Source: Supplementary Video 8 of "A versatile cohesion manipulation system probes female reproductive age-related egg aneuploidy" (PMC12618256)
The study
The authors engineered mice in which the meiotic cohesin subunit REC8 carries a C-terminal FKBP12(F36V)-mClover3 tag, so that REC8 can be targeted for degradation in live oocytes and eggs, either with the small molecule dTAG-13 or with a nanobody. They film chromosomes after these treatments.

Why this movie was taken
It is the GFP nanobody condition of the nanobody TRIM-Away test; a Gephyrin nanobody serves as control in a separate movie. A metaphase II-arrested egg from a REC8-FKBP12(F36V)-mClover3 mouse, expressing TRIM21, was microinjected with mRNA encoding a GFP nanobody, which recognises mClover3 and is meant to direct REC8 to degradation. Grey is H2B-mScarlet, marking chromatids; REC8 itself is not shown. Single panel, confocal time-lapse, one frame every 6 min, printed clock 0 to 210 min (0 is the start of imaging). Z-stacks covered about 40 µm in 1.5 µm steps; how they are displayed here is not stated. Scale bar 10 µm.

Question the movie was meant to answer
Does targeting REC8 with a GFP nanobody affect the arrangement of the chromatids in an arrested egg over time, and if so, how and when?

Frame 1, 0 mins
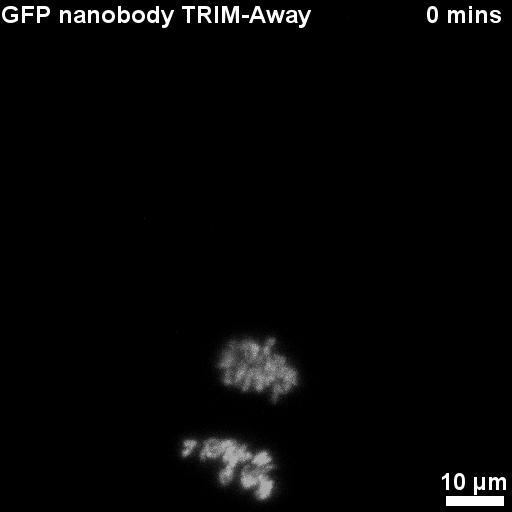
This egg is arrested in metaphase II, with 20 chromosomes, each a pair of sister chromatids, held on a spindle that H2B-mScarlet does not show. After arm cohesin is cleaved in meiosis I, sisters stay joined mainly by REC8 cohesin protected around their centromeres. Microtubules pull the two sister kinetochores toward opposite poles, and cohesin resists, creating the tension that holds each pair at the equator. Cytostatic factor keeps APC/C, and therefore separase, restrained until fertilisation. The experiment tries to remove REC8 without that signal: the nanobody should bind mClover3 on REC8 and bring in TRIM21, which directs it to the proteasome. If REC8 alone holds the sisters, they should come apart while the egg stays arrested.

For now the egg's chromosomes, probably the dimmer group of fine rods, form one cluster about 14 by 11 µm, with short arms projecting from its edge and no chromatids clearly separated from it. The brighter, clumpier group about 17 µm away, centre to centre, is most likely the first polar body's chromatin, consistent with a spindle lying near the cortex. The plate seems to be seen obliquely, so its alignment is hard to judge. Compactness alone does not show that cohesion is intact: sister pairs cannot be resolved, REC8 is not visible, and degradation may already have begun before imaging.

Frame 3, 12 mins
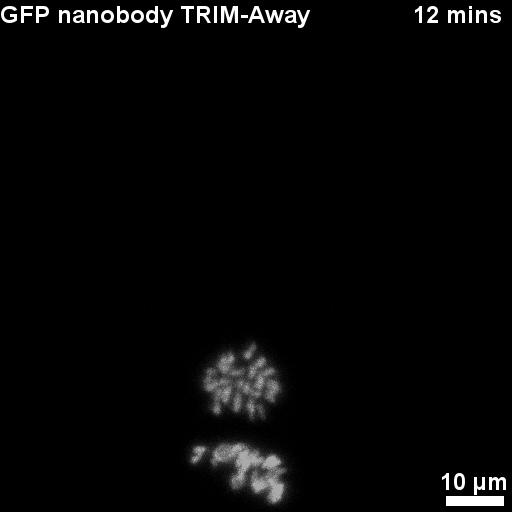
The egg's chromosomes have moved from a tightly packed cluster into a rounder, more open arrangement, but they have not split into two groups. Gaps are already visible at 6 min and are clear by 12 min, when about two dozen short rods can be picked out. The group's longer dimension stays near 14 µm while the shorter one grows from about 11 to 13 µm.

Two processes could produce this. The spindle may be turning so that the plate is seen more nearly end-on, where intact chromosomes would spread into a disc. The group's shift relative to the polar body chromatin, whose shape hardly changes, fits some spindle movement. Alternatively, REC8 loss may already be weakening centromeric cohesion, letting sisters drift apart. A count slightly above the 20 expected for intact pairs hints that some rods are single chromatids, but two arms of one chromosome could also be counted separately. Reorientation, some loosening or both remain possible: there is no clear poleward separation, and the rods cannot yet be assigned as singles or joined pairs.

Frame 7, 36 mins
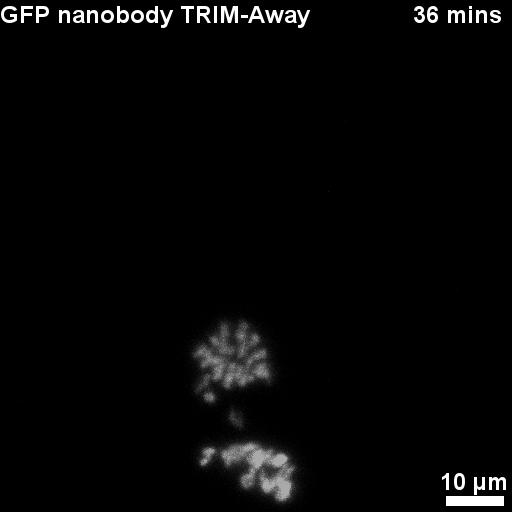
The egg is starting to lose chromatin from its metaphase group, possibly because REC8 loss is weakening centromeric cohesion in a few pairs first. One small body at the edge nearest the polar body stands slightly apart by 18 min and stays beside the group. A second stretches out from the same side at 24-30 min and stands clear by 36 min, about 4-5 µm from the group's edge. Part of this gap opens because the main group moves away from the polar body, but the stray also shifts sideways by about 3 µm between 30 and 36 min, so it is not simply left behind.

Once cohesion fails, single chromatids cannot sustain opposing pulls, so they should drift or follow one pole. The second stray carries roughly one-fortieth of the egg's displayed chromatin signal, about a single chromatid's share, although a small or deeper whole chromosome could look similar. A stray alone is not proof of cohesion loss: in the study's DMSO-treated control egg, one or two bodies also leave the plate briefly and rejoin it. Reorientation alone explains less now than at 12 min. Still, most rods remain in a radial rosette, so there is no anaphase-like split into two sets.

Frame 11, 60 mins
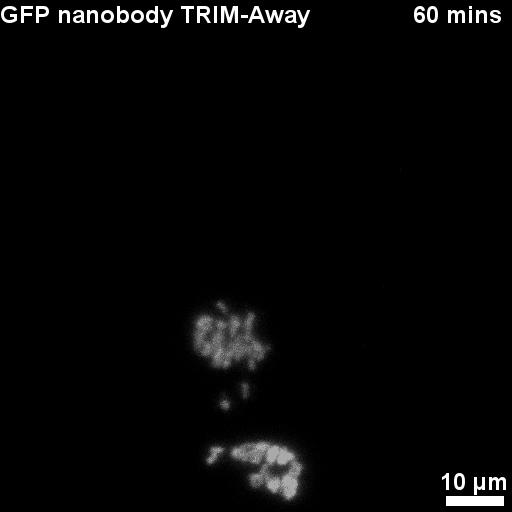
Small chromatin bodies continue to leave the egg's plate, which loses its radial order without a coordinated split. This suggests cohesion failing pair by pair, with freed chromatids moved by spindle microtubules. The body that first stood apart at 18 min probably becomes the rod that swings about 3.5 µm off one flank by 48 min and is no longer seen there at 54 min, while two other bodies lie on the polar-body side. By 60 min these sit about 3 and 6 µm from the group, each carrying roughly one-fortieth of the displayed chromatin signal, and another small body stands at the far side. Bodies on opposing sides fit single chromatids following different poles, although they cannot be paired as sisters.

The stray that stood clear at 36 min is gone by 42 min, so strays can rejoin the group or leave the displayed depth. The rosette has become a shorter, irregular block with many roughly parallel rods, so spindle turning may also contribute. The polar body chromatin begins to change too, as neighbouring clumps draw together, so not every chromatin change here need come from cohesion loss in the egg.

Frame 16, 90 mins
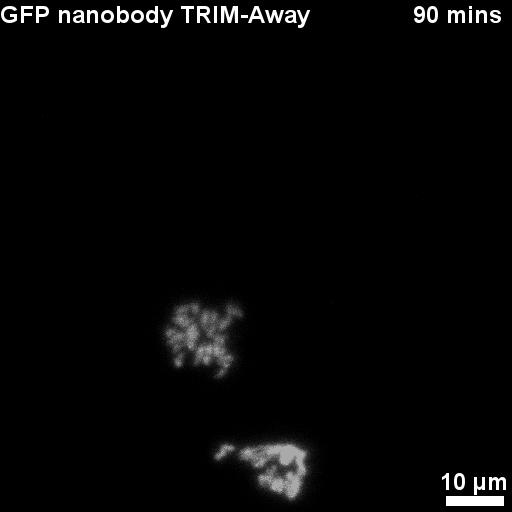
The egg's chromatin is still rearranging without an anaphase, which fits chromatids that have lost stable sister attachment shuttling on a spindle still held in arrest. From 66 to 78 min many rods lie roughly parallel, probably drawn out along the spindle axis. The two strays persist at 66 min but are gone at 72 min, just as rods extend from the group's edge on that side, so they may have rejoined it. Another small body stands there at 78 min and is gone by 84 min. Excursions therefore look reversible rather than a steady shedding.

A looser two-row pattern at 78 min does not last, and by 90 min short rods point in many directions across a gappy group about 13-15 µm across. Similar returns are known from mouse eggs with partly degraded REC8, where most single chromatids stay near the equator and about 62% of misaligned ones are brought back within 3 hours (PMC9858517). That may be happening here, although a control egg with cohesion left in place can also show a brief stray. Spindle turning probably contributes, and individual sisters still cannot be followed.

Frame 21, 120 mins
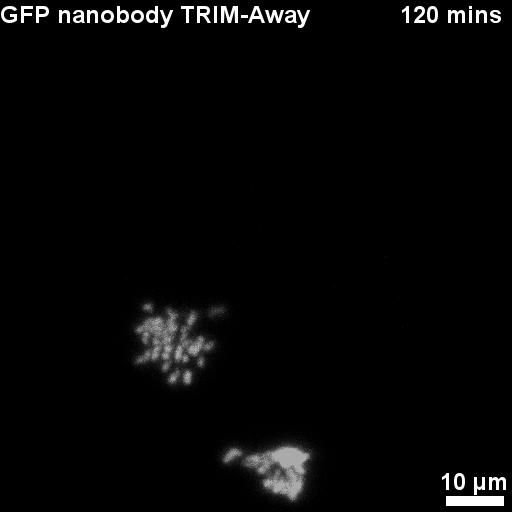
The egg's chromatin is again open into small, separate rods, with excursions now on several sides, which adds to the signs that sisters have lost their attachment. By 120 min about two dozen bodies or slightly more can be picked out. That is close to the number visible in the open rosette at 12 min, and more than during the compact, side-on phase at about 54-84 min, so viewing angle accounts for part of the change. The rods are now more sharply separated, and exceeding the 20 expected for intact pairs suggests at least some are single chromatids, although overlap makes the count rough.

Bodies separate on the side away from the polar body at 102 min; at 108 min two parallel rods about 1.5 µm apart stand off the polar-body side. One compact body lies there, about 3-4 µm out, at 114 min, and two rods sit nearer the group at 120 min. The parallel rods could be a still-joined pair or two singles, so cohesion loss may be incomplete.

Many rods remain roughly parallel, probably because microtubules still pull on their kinetochores. The group drifts about 5 µm without splitting into two sets, so the egg shows scattering, not anaphase, consistent with continued arrest.

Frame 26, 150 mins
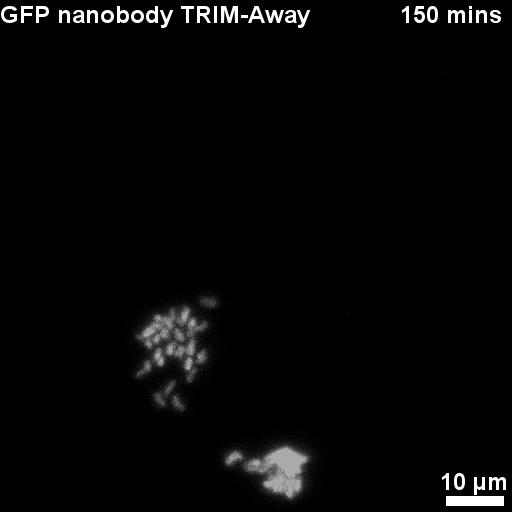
The egg's chromatids are now separating individually, which strengthens the case that many sisters have lost cohesion. Between 138 and 144 min the group opens into about 28 short rods of similar size with clear gaps between them. That is above the 20 expected for intact pairs, although overlap, the displayed depth and a few rods that read as two keep the count approximate.

At 126 min many rods still lie roughly parallel, then the group tapers toward the polar body at 132 min. One rod stands about 4 µm off that side at 138 min, two bodies lie there at 144 min and three by 150 min, while another appears on the far side. The chromatin now spans about 21 µm, up from about 16-19 µm at 126-144 min. These small sets may be chromatids drawn toward opposite poles through single kinetochores, but sisters cannot be matched.

Most rods stay in the central group, so this is still asynchronous scattering, not anaphase. Unstable or merotelic attachments, or arm-directed forces pushing chromatids from the poles, could be holding them there. F-actin is another candidate: in mouse eggs stripped of REC8, stabilising it keeps separated chromatids near the equator (PMC9858517).

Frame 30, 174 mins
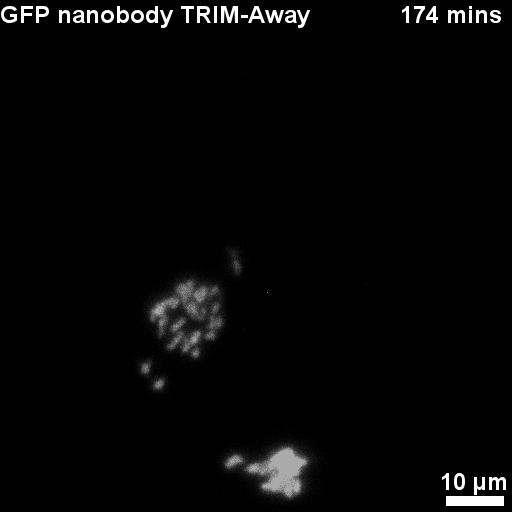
The egg now keeps a few chromatids at two opposite ends of its chromatin, probably because each has lost its sister and follows a single kinetochore's pull toward one spindle pole. Two or three bodies stay on the polar-body side throughout, most carrying about a single chromatid's share of the displayed signal when separately resolved. The small set that stays opposite carries about twice that at 162-168 min, so it may be two singles or one undivided pair. The sets move from about 18 to 25 µm apart, close to the 23 ± 2 µm measured for mouse metaphase II spindles (PMC2556383), so they may mark the poles. Excursions now look reversible only for some: one polar-body-side rod nears the group by 168 min and is no longer separate at 174 min.

Most chromatin stays in a gappy central group about 13-14 µm across, where attachments may still be unstable or some sisters still joined. The group shifts about 5 µm, mostly sideways and only about 2 µm farther from the polar body, and the line joining the outlying sets tilts slightly, as if the spindle is moving and turning. This remains scattering without anaphase, consistent with continued arrest.

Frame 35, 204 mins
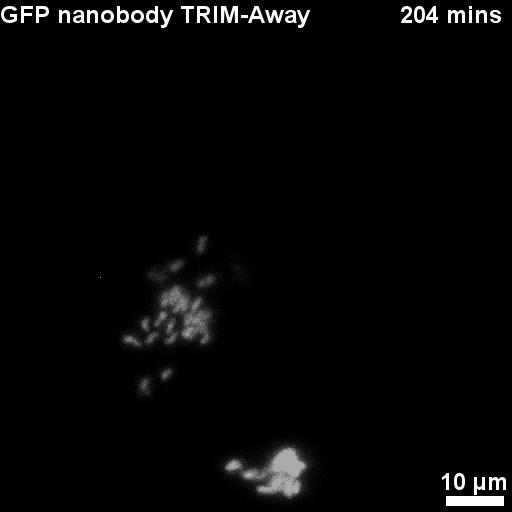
The egg is losing more chromatids from its central group, now mainly away from the polar body, as expected if singles without sisters increasingly follow one kinetochore's pull. On that side one faint body is present at 180 min and two from 186 min. From 198 min rods string outward, and by 204 min four or five bodies stand apart, two of them faint, probably because they lie deeper.

Exchange continues on the polar-body side: one of two strays closes on the group by 186 min and is no longer separate at 192 min, but two bodies stand there again from 198 min. The outermost bodies remain about 25-26 µm apart, so the span has stopped growing even as its ends gain chromatids, which fits a limit set by spindle length.

The central group is now irregular, with separate rods along one flank and a denser remainder where some sisters may still be joined. Departures remain staggered and uneven between the two sides, so this is advanced scattering without an anaphase split, consistent with cohesion loss during continued arrest.

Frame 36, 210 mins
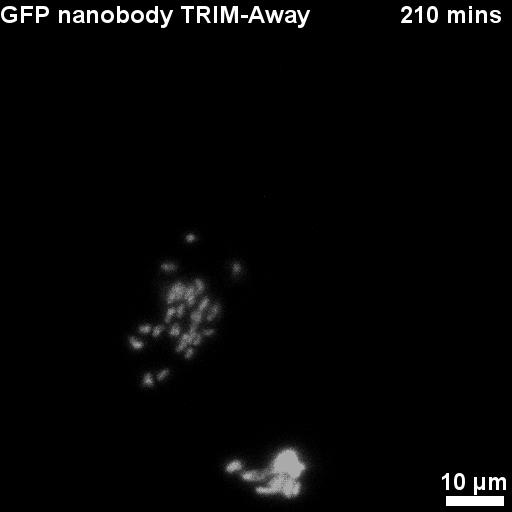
The egg ends the movie with its chromatids scattered but still without an anaphase, as expected if REC8 loss removes sister cohesion while the arrest holds. Over these last 6 min the denser parts of the central group loosen into more separate short rods, which weakens my suggestion that they hold still-joined sisters, although the end away from the polar body stays clumped. Roughly 25 or more bodies can be picked out, with overlap and depth hiding others.

Exchange continues: three bodies now stand apart away from the polar body, down from four or five, probably because one or two rejoined the group or changed depth. Two remain on the polar-body side, and the outermost bodies are still about 25 µm apart.

Across the movie, short rods were resolved by 12 min, strays came and went from about 18 min, and lasting dispersal to two ends followed from about 150 min. REC8 loss itself is unseen. In the Gephyrin control movie the chromosomes stay in one plate, without strays, over the same 210 min, which supports attributing the scattering to the GFP nanobody, with one egg shown for each condition.

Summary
In a metaphase II egg, centromeric REC8 cohesin holds sister chromatids together against microtubule pulling, while cytostatic arrest restrains separase. Here the nanobody and TRIM21 should remove REC8 without that anaphase signal.

The egg's chromosomes began as one cluster (0 min) and opened into a radial rosette by 12-36 min, probably partly because the spindle turned. About two dozen short rods could already be picked out at 12 min, slightly more than the 20 expected for intact pairs; the count fell while the group was compact (about 54-84 min) and reached about 28 at 138-144 min. Small bodies, many carrying about a single chromatid's share of signal, left the group from 18-36 min, but many excursions to about 90 min were reversible. From 150 min small sets persisted at opposite ends, reaching about 25 µm apart by 174 min, probably near the spindle poles. Exchange continued to 210 min, with many rods still central. Chromatids therefore scattered asynchronously, without splitting into two sets, as expected when cohesion fails under continued arrest.

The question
Yes: in this egg the chromatids lost their ordered arrangement and scattered. Loosening and the first strays appeared by 36 min, individual rods were sharpest at about 114-150 min, and lasting dispersal followed, as at 174 and 210 min. In the Gephyrin control movie one connected plate, about 12-16 µm long, persists for the same 210 min, which supports a specific effect of the GFP nanobody.

The movie answers how and when the arrangement changed well, but the cause only partly. REC8, the spindle and kinetochores are unseen, sisters cannot be paired, and overlap makes counts approximate. Early strays alone are weak evidence, since in the study's DMSO-treated egg one or two bodies also leave the plate briefly and return; persistent dispersal is the stronger sign. The oblique, turning plate obscures the onset, and time 0 is the start of imaging, so the delay after injection is unknown. One egg per condition is shown.

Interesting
1. The chromatin group first comes slightly nearer the polar body (17 to 15 µm, centre to centre, by 12 min), then moves away to about 28 µm by 120 min and 31 µm by 174-210 min. The egg's group moves about 15 µm in the field and the polar body about 7 µm. The spindle may be sliding along or detaching from the cortex, or the whole egg may be turning. This need not follow from cohesion loss: in a DMSO and IgG control egg the separation also changes by well over 10 µm, there mostly shortening. I am confident of the displacement, not its cause. Imaging actin, membrane and tubulin would test this.

2. The polar body's chromatin draws together from separate clumps to a merged mass, gradually from about 48-60 min onward, and its outline shrinks by roughly a quarter. The polar body of the DMSO-treated egg keeps its shape over 200 min. It may be degenerating, though turning or display saturation could contribute. Confidence is moderate; 3D volumes and viability or caspase probes would help.

3. Many chromatids stay central while a few reach the ends. Merotelic attachment, polar ejection forces, residual cohesion or F-actin could hold them: in mouse eggs with REC8 degraded, stabilising F-actin restricts scattering, and after partial degradation removing it accelerates scattering (PMC9858517). Confidence in the pattern is fairly high, in the mechanism low. Labelling kinetochores, microtubules and REC8, and perturbing actin or Aurora kinases, could separate these.

